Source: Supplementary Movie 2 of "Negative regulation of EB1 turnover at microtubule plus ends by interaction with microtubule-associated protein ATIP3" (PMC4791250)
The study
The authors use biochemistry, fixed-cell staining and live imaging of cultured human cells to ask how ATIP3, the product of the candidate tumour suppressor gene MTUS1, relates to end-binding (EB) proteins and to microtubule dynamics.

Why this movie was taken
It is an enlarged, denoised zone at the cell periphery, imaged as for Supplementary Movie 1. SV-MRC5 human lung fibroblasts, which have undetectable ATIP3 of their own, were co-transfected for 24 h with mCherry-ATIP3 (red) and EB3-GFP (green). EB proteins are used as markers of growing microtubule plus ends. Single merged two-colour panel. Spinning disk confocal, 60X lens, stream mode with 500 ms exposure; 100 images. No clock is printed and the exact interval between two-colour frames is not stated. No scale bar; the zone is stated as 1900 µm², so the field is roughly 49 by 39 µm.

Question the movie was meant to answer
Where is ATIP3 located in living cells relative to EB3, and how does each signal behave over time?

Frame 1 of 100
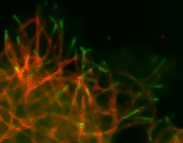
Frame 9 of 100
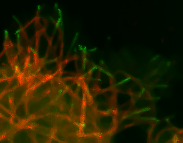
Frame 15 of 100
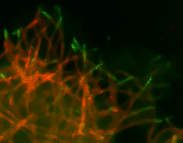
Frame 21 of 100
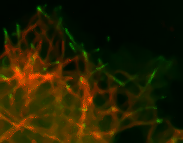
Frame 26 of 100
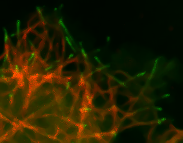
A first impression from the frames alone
The ATIP3 network forms polygons with three-way junctions that open and close, unlike a simple array of outward microtubules. Frames: ATIP3 forms closed polygons, Y-junctions, loops and broad patches. Gaps open (38, 59, 70), strands extend without EB3 at their tip (59-64) and others withdraw. Known: overexpressed MAPs can zip microtubules into Y-shaped bundles, and peripheral ER shows very similar polygon dynamics. Inference: zippering and unzippering of ATIP3-linked bundles is the leading explanation, but ATIP3-coated strands could follow ER, or a fraction of the ATIP3 signal could lie on membrane. Without tubulin, movement of ATIP3 strands cannot be equated with polymer growth or loss.

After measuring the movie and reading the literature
Shifting mesh of microtubules seen with ATIP3
In one cell, the changing net of red ATIP3 strands is best explained as crossing, partly bundled microtubules blurred by limited resolution and denoising, although no microtubule or membrane marker was filmed to settle it.

Three tests that would settle this cannot be run: there is no tubulin channel, no ER marker and no ATIP3-free cell. Everything below concerns one cell.

The gaps are real. Supplementary Movie 1 is the same cell without denoising. In its raw averages the rim outshines the inside in 99.5% of 430 gap outlines. Drift is small and no frames repeat. Gaps split and merge, but my counts include threshold flicker.

The polygons are not shown to be special. Three-branched junctions make up 399 of 624, or 64%; randomly crossing lines give 55-73%, and the TIRF movie of microtubules 71%. This metric simply cannot distinguish them. By eye, raw fibres cross where the denoised version shows webbed corners, and the supplement confirms four Safir iterations.

What are the strands? The firmest evidence is coincidence with weak EB3 lattice staining, which the paper itself describes. Away from comets, 71% of ATIP3 ridge pixels carry positive raw EB3 signal against 29% after a shift, and the raw correlation of 0.57 is still 0.48 after removing a 25% colour leak. This supports microtubules, though ER running along microtubules could partly share it.

A second test is weaker than I first claimed. ATIP3 rises behind EB3 comets in 53 of 70 groups relative to matched null pixels. Green leak matters: with the likeliest values, 5-15%, the excess is 49 to 40 of 70 with confidence intervals above zero, but at 20% the interval touches zero and at the 25% upper bound the effect is gone, 34 of 70. I therefore treat it as probable support, not proof, that ATIP3 strands are laid down behind growing ends.

Zippering remains untested in any useful number. Strands merge and separate in raw kymographs, but the single V-shaped apex that I measured did not travel. 'Extension without EB3' is unresolved: 64% of red gains lacked a comet, but so did 58% of stable ridges, and gains were less often comet-associated than stable ridges, which does not favour simple EB3-led growth.

ATIP3 on microtubules and bundling at high expression are already in print (PMC2749209), and the source paper warns of bundling. What is left is an unquantified description of gap turnover. Commitment: crossing, partly bundled microtubules, about 83%; ER as the main account about 8%.

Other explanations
1. ATIP3 strands are ER, or ATIP3 is partly on membrane (about 8% as main account). For: sheet-like patches and polygons in denoised frames. Against: EB3 lattice coincidence surviving leak removal, straight raw fibres, published co-staining of ATIP3 with tubulin. Untested: no ER marker; EB3 coincidence alone does not exclude ER lying along microtubules.
2. Zippering and unzippering as main driver of the gaps (about 20%, a sub-case of the microtubule reading). For: ATIP3 overexpression is reported to bundle microtubules; strands merge and separate in kymographs. Against: no travelling junction in the one apex measured; too few measured to exclude.
3. Denoising artefact only (about 3%). Against: gaps are in raw data. It does appear to exaggerate webbing.
4. Strands extending without EB3. 64% of 870 red gains had no nearby comet, but 58% of 2,804 stable ridges also had none and 69% of 983 losses: not discriminating, so unresolved.

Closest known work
Nearest opened paper: PMC2749209 (selected passages): GFP-ATIP3 colocalises with alpha-tubulin at low expression and forms bundles at higher expression in several lines. Same protein, localisation and bundling; it gives no polygon or gap dynamics in those passages. What is left as new is only a description of gap turnover in one overexpressing cell, without mechanism. PMC4791250 (source, opened): lattice localisation, bundling caution, back-tracking on shrinking ends. PMC8147298 (opened, a check, selected passages): review, ATIP3 along the whole lattice. Search abstracts only: PMC3578873 (MAP65 bundling in vitro, different MAP), PMC8741771 (polygon networks of keratin bundles and ER), PMC11077360 (ATIP1 isoform on mitochondria).

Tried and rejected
Junction order and face count cannot tell this network from crossing lines. EB3 at gap splits, 55% of 121 against 43% of 1,147 unsplit gaps: mask areas differ, not used. Red gains and losses scored for EB3: 36% and 31% against 42% for stable ridges, opposite to a simple EB3-led account; adjacency to a loss 89% (no EB3) and 91% (EB3) against 86% chance: neither discriminates. By region, leak-subtracted (25%) comet gain was above its null in 11/21, 11/26 and 12/23 groups, that is, no effect anywhere at that leak. Apex tracking found no zipper. First loading of Movie 1 failed on greyscale, corrected in a check.

